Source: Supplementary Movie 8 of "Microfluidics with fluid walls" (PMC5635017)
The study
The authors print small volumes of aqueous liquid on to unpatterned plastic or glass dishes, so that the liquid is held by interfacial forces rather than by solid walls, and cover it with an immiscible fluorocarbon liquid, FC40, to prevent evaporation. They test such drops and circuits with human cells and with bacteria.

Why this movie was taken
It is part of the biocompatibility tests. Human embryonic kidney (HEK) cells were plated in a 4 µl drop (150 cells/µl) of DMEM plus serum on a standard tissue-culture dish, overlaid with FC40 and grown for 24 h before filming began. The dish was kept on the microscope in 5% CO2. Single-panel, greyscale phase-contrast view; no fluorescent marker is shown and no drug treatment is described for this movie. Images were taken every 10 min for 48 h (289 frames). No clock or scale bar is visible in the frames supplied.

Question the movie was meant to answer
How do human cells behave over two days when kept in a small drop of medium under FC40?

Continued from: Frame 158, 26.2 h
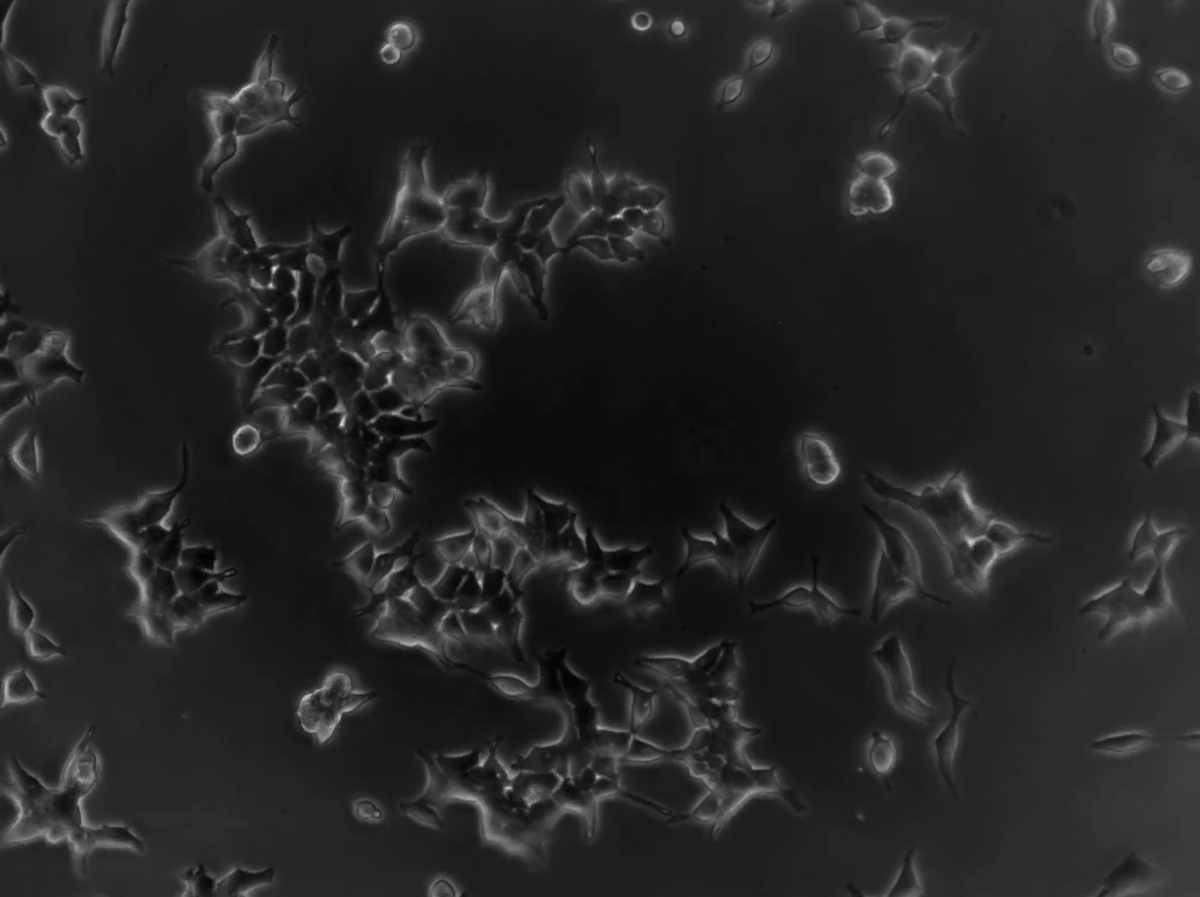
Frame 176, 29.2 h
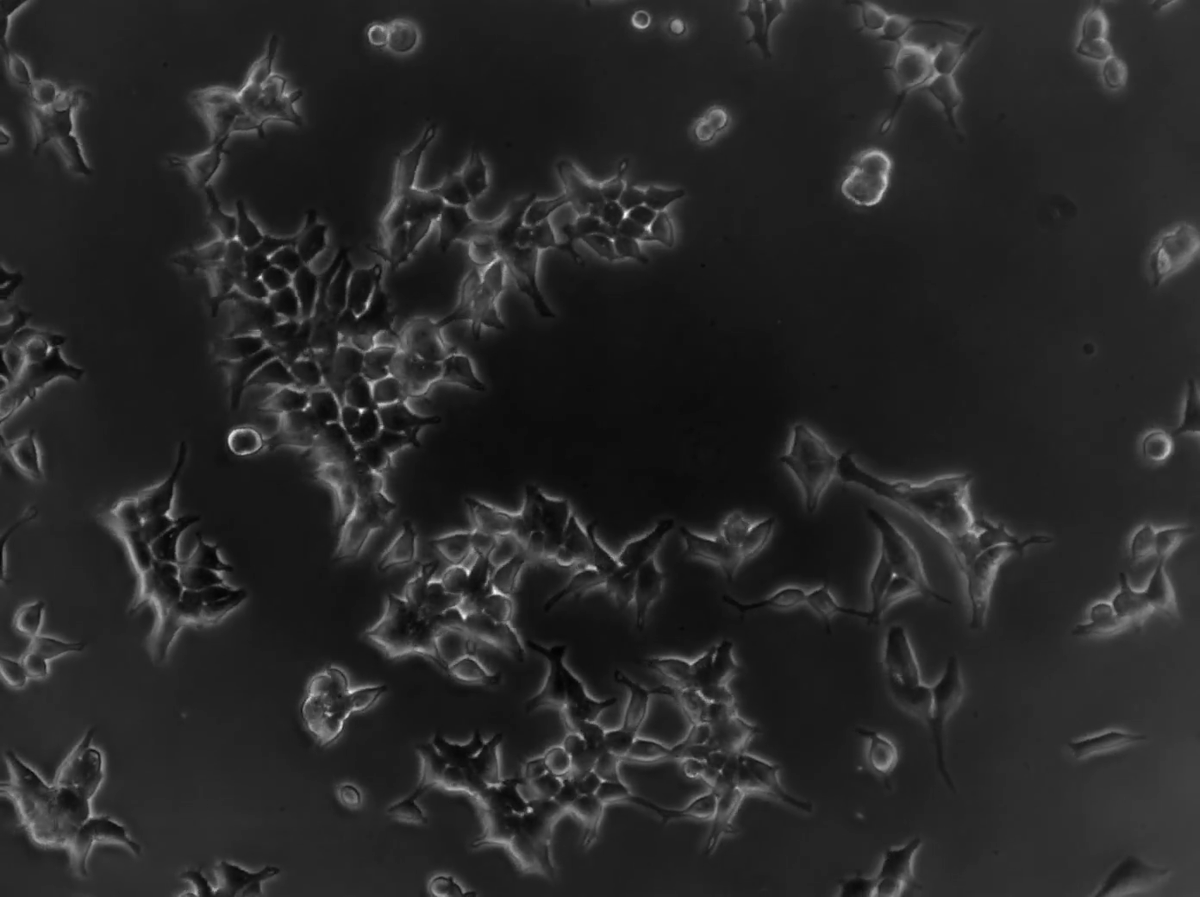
The population is still dividing, while a one-cell bridge is lost without division. The spindle cell joining the middle and lowest islands withdraws by 27.2 h, is round at 27.7 to 28.2 h, then tapers again beside the middle island by 28.3 to 29.2 h. No second body appears, so this is more likely retraction and partial re-spreading than mitosis; cells that lose part of their adhesion can round by a route that resembles mitotic rounding (PMC10165398). A cell under that island's right arm shows the contrast: round by 27.3 h, it cleaves at about 28.5 h and is flat by 29.2 h.

The daughters left of the right-hand island have spread into an angular shape by 27.7 h and reach its tip, showing that anchorage recovers within about two hours. Below them, elongated cells make contact and form a V.

Some cells still fail to spread. The round body on the large upper island's left flank lasts all three hours, longer than ordinary mitosis. Two spindle cells linked by a thread at the top retract into a doublet that stays rounded, more likely detachment than division. In the older top doublet the larger lobe swells and looks smooth while its partner shrinks, so it is perhaps dying.

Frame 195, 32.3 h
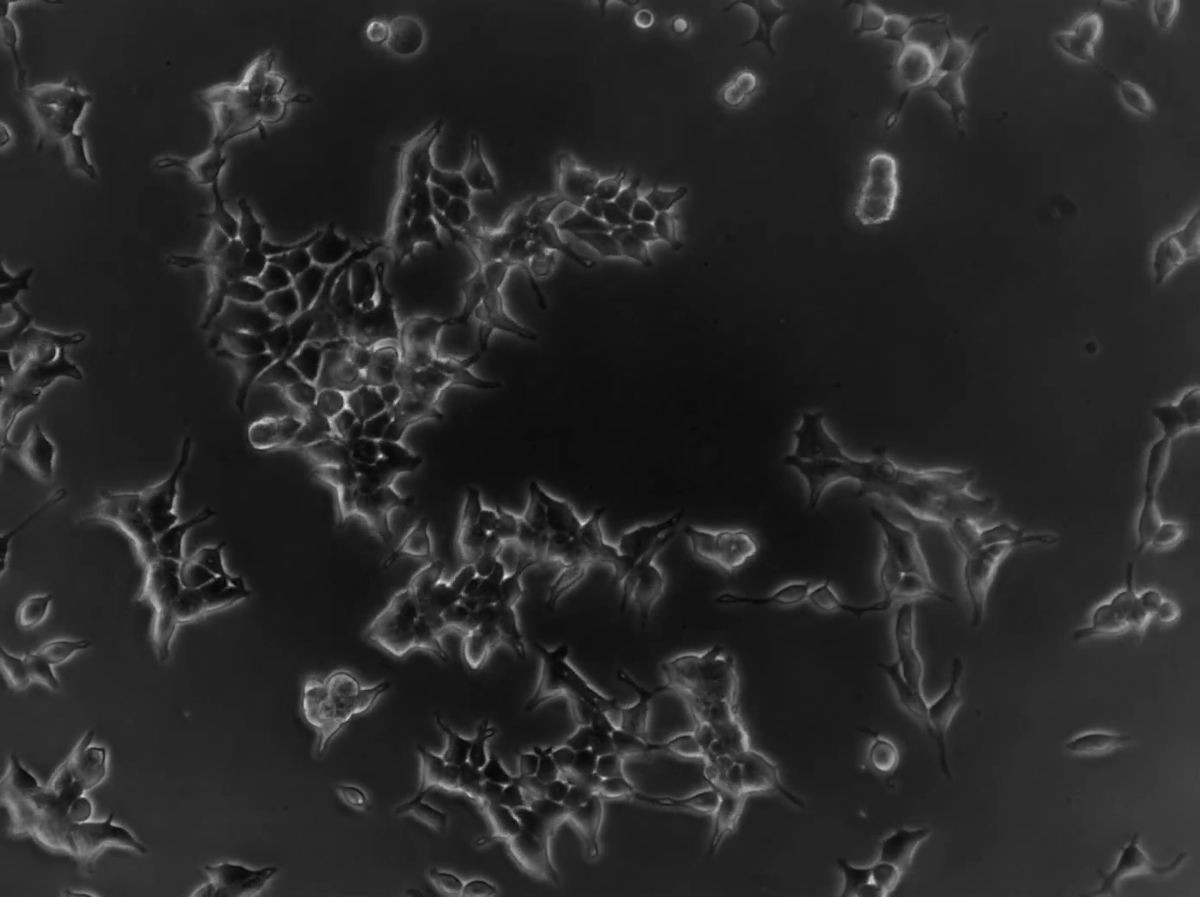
The population is still dividing within its islands, and newly born cells extend links between groups. At the right edge, a cell round at 29.2 h cleaves at 29.7 h; its daughters elongate by about 30.5 to 31.2 h, joined to the group above, and touch the group below by 32.3 h, so a bridge has been built directly by division. In the lowest island, a cell round at 29.5 to 29.8 h is two bodies by 30.2 h and part of the sheet by 31 h. In a group at the right edge another cell rounds at 31.8 h and is a doublet at 32.3 h. By contrast, the former bridge cell below the middle island rounds slightly at 29.5 h and tapers again by 30.2 h without dividing, then is drawn up against the island. One arm of the V pair also stretches up toward the group above it.

Cohesion outweighs spreading elsewhere: the small group right of the middle island, which includes a rounded doublet from 29.5 h, contracts into a persistent bright cluster, and the lowest island's right arm smooths into a mound.

The round body on the large island's left flank gains a stalk by 30.2 h and looks two-lobed by 32.3 h, so delayed re-attachment remains possible. The older top doublet's swollen lobe now has a weaker phase halo, strengthening the case for death.

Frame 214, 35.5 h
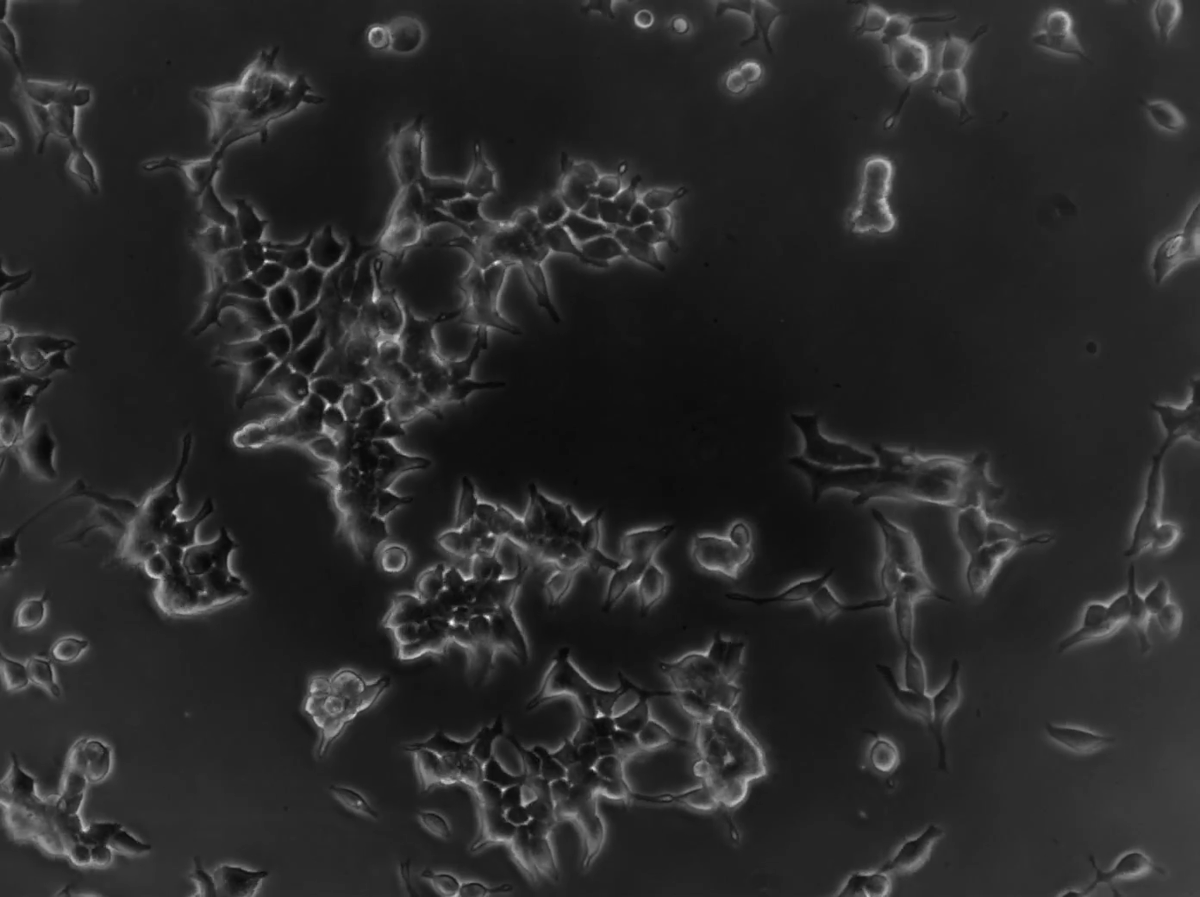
The cells are still dividing, and protrusions are linking groups that were separate. A tapered cell at the lower end of the far-left island rounds by 33.3 h, appears as two small bodies at 34.0 h and is back in the island's margin by 34.5 h, a course that fits mitosis. The island's opposite side meanwhile sends thin processes outward, and by 35.0 h one appears to meet the process of a cell at the left edge.

Other contacts are lost. A cell at the lowest island's left tip has become a separate spindle by 34.0 h. The cell between the large upper and middle islands contracts from about 34.0 h and is round at 35.5 h, either entering mitosis or detaching.

The two-lobed body on the large island's left flank elongates into a finger from 34.0 h, favouring delayed, partial re-attachment over death. The bright cluster at far right also re-spreads. In contrast, the lowest island's right arm mounds further, probably because cohesion still exceeds its grip on the plastic.

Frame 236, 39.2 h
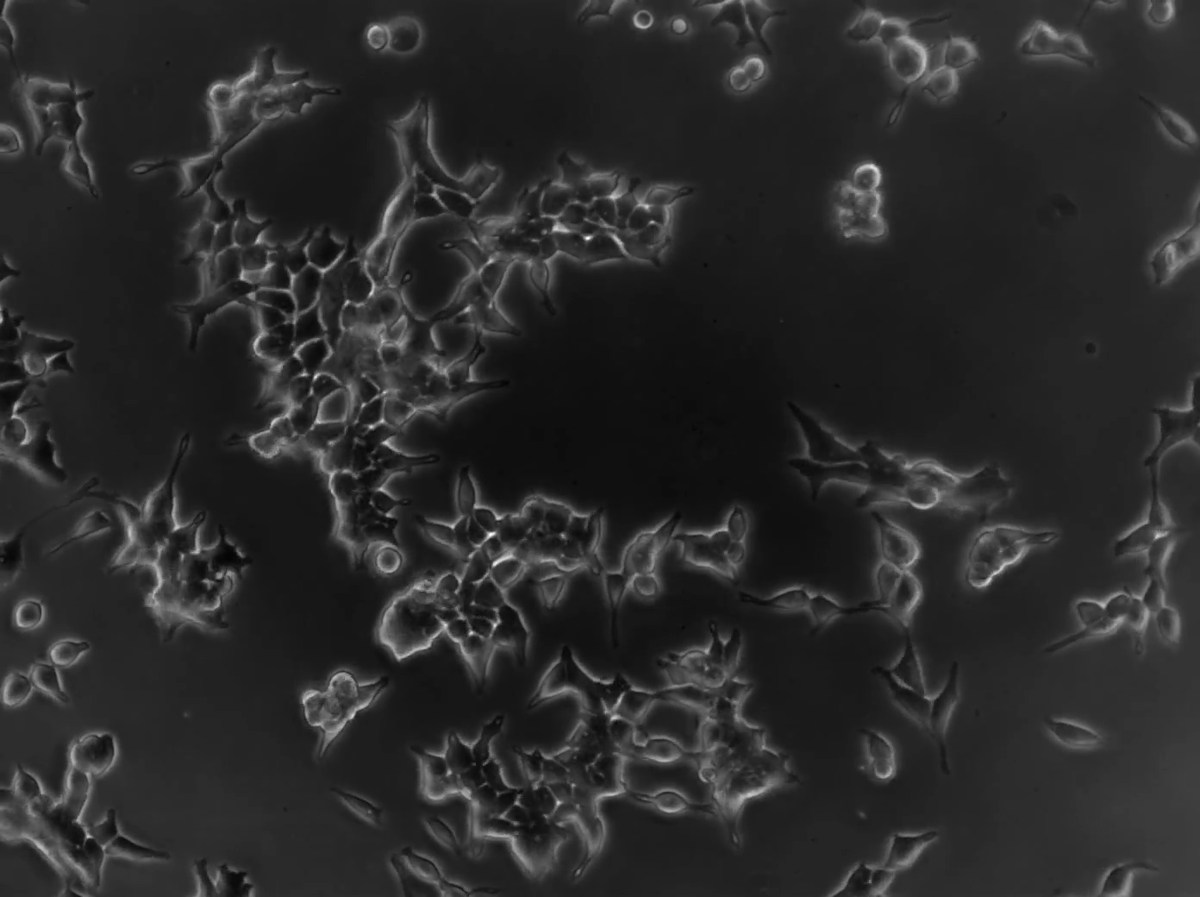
The cells are still dividing, and mitotic rounding again loosens contacts. In the middle island's right arm, two neighbours are round by 37.0 and 37.7 h and cleave almost together at 38.2 to 38.3 h; their four small bodies have mostly re-spread by 39.5 h. Below the right-hand island, the cell joining a small group to it is round at 37.3 h, when the link is lost, and divides at 38.0 h. The group then compacts, so mitosis probably cut this link and cohesion kept the daughters gathered.

An isolated cell at lower right, rounded for about eight hours with thin retraction fibres, cleaves at 38.2 h, and its two daughters are flattening by 39.2 h. Long rounding therefore need not mean death.

The lowest island's right arm, mounded at 35.5 h, regains pointed edges by about 37.3 h, and spindle cells span its gaps, so that contraction was reversible. Conversely, the middle island's lower-left cells draw into a smooth mound.

The cell between the large upper and middle islands stays round for nearly four hours, favouring detachment or mitotic delay over normal mitosis. The finger on the large island's flank shortens and joins neighbouring cells, supporting delayed re-attachment.

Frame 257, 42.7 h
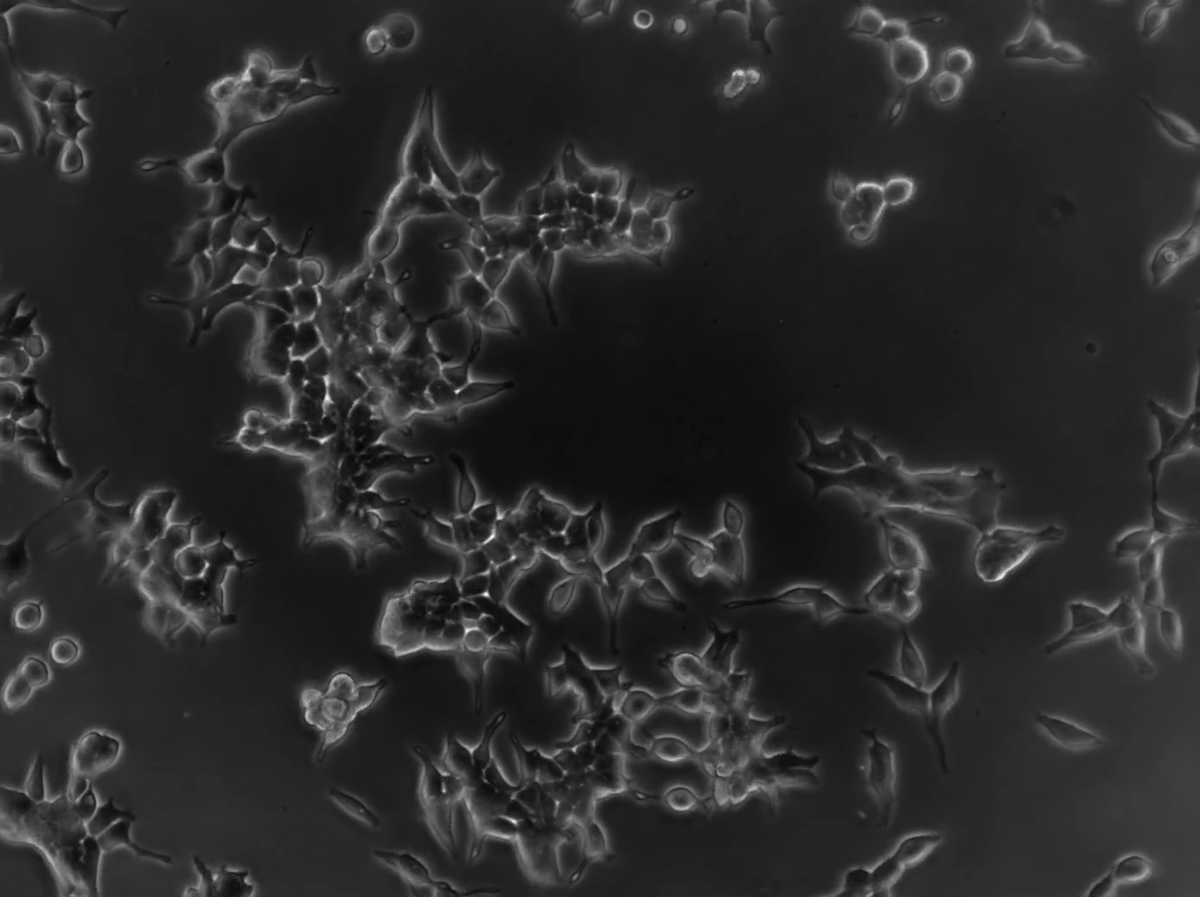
The cells are still dividing, and the cell that had seemed stuck between islands divides at last. It stays round beside the large upper island's lower tip until 40.7 h, turns irregular at 40.8 h and is two round bodies by 41.2 h; these flatten into the tip, which fans out by 42.7 h. After more than five hours rounded it completed cytokinesis, so mitotic delay or a detached cell entering mitosis fits better than simple re-attachment. In the middle island, a round cell cleaves at 40.8 h and is part of the sheet by about 41.5 h. Another, on the lower edge of the large island's right arm, is round at 41.0 h and then blends back in, a course that fits mitosis. The isolated daughters at lower right have spread into an elongated shape by about 40.8 h, so anchorage recovers without neighbours too.

The compact group below the right-hand island touches it again by about 40.5 to 41 h, and the contact broadens by 42 h, so that separation was reversible.

At lower left, tapered cells draw in and one is fully round at 42.7 h, entering mitosis or retracting. The smaller top doublet shrinks and becomes irregular, probably stressed or dying.

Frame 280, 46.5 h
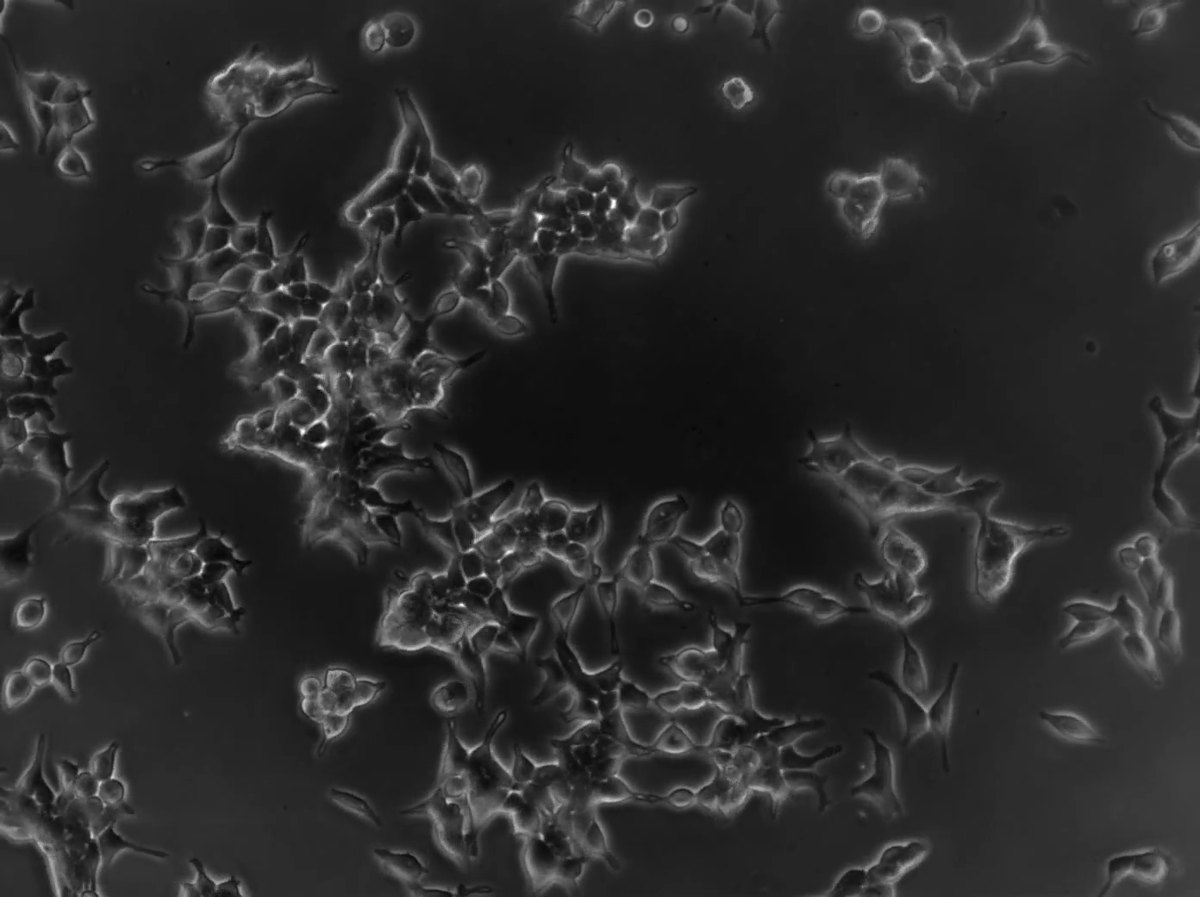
The cells are still dividing near the end of the second day, so the drop evidently still supports mitosis. Below the right-hand island, one cell is round from about 43.7 to 45.2 h, cleaves at 45.3 h and is still a compact doublet at 46.5 h. In the strand beneath the arch, a cell rounds by 43.2 h and is a doublet at 44.0 h; its neighbour rounds next and splits at about 45.2 h, and the daughters are spindle-shaped or flat by 46.5 h. At upper right, each cell of a round pair divides, at about 43.2 and 44.2 h, and the four daughters spread and link to the neighbouring group by 45.7 h. An unusually large round cell beside them, rounded for hours, breaks up into unequal lobes at 45.3 to 45.5 h, probably an abnormal cleavage. At lower left, a round cell becomes two bodies by 43.5 h, tapered again by about 44.3 h.

On the large upper island's right flank, a tapered cell rounds at 43.7 h and appears to cleave at about 44.7 h, and the flank is afterwards a persistent mound, so new cells pile up rather than spread. The arch's left leg draws back to a thin contact, probably under actomyosin pull. The small irregular top doublet compacts further, strengthening the case for death.

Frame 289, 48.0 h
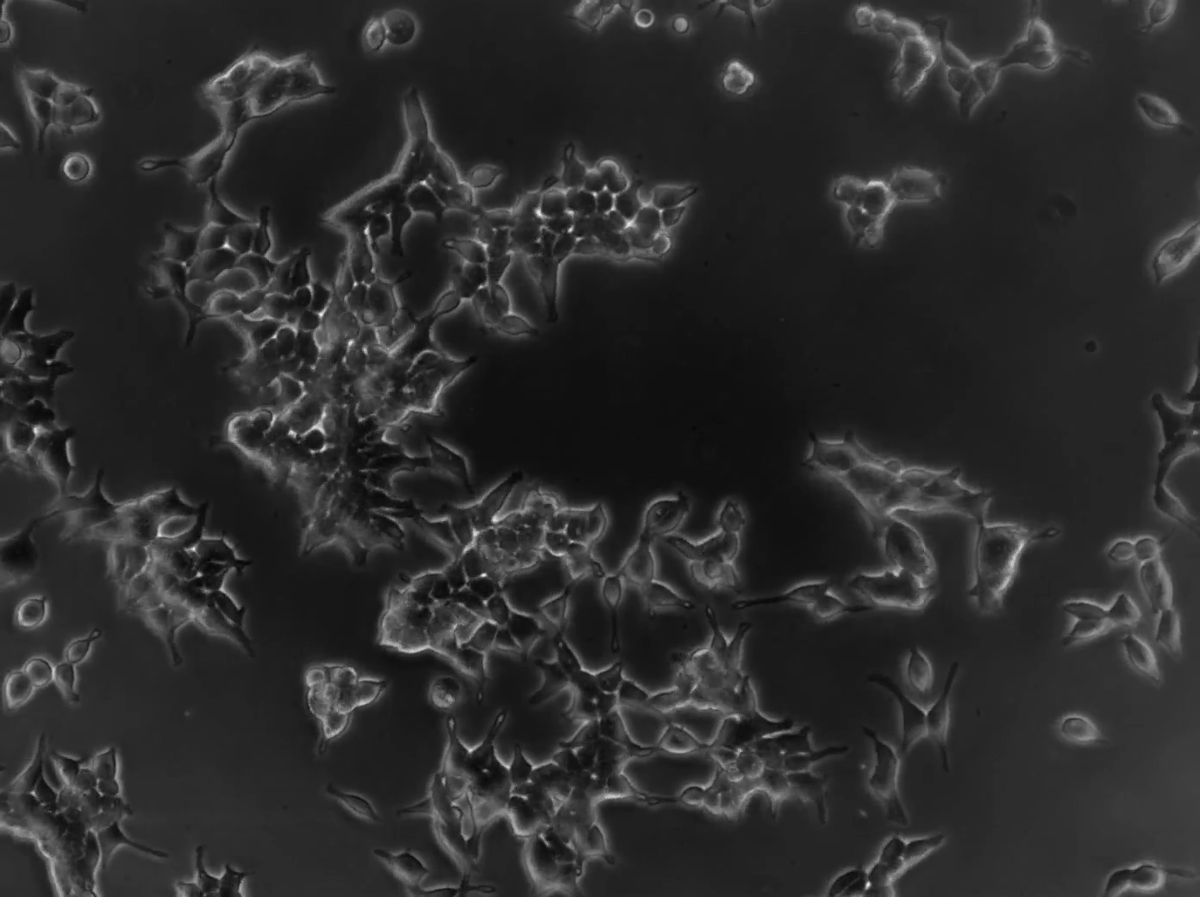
The cells end the movie, about 72 h after plating, still attached, contracting and probably dividing. On the large upper island's left flank, a cell rounds at 46.7 to 47.0 h and blends back in by about 47.5 h, a brief course that fits mitosis. The round bodies below the right-hand island flatten into its chain, so recent daughters are regaining adhesion. The round cell beside the arch also tapers by 48.0 h, and the bright mound at upper left spreads, widening its link to the cell below.

Tension still breaks thin contacts: the cell above the V pair loses its thread to the group above and becomes oval. A solitary spindle at lower right shortens and a cell at far upper left rounds, both entering mitosis or detaching.

The drop therefore supports adhesion, motility and division for two days of filming. A few bodies at the top never re-spread, and without a conventional culture alongside, normal growth rate remains untested here.

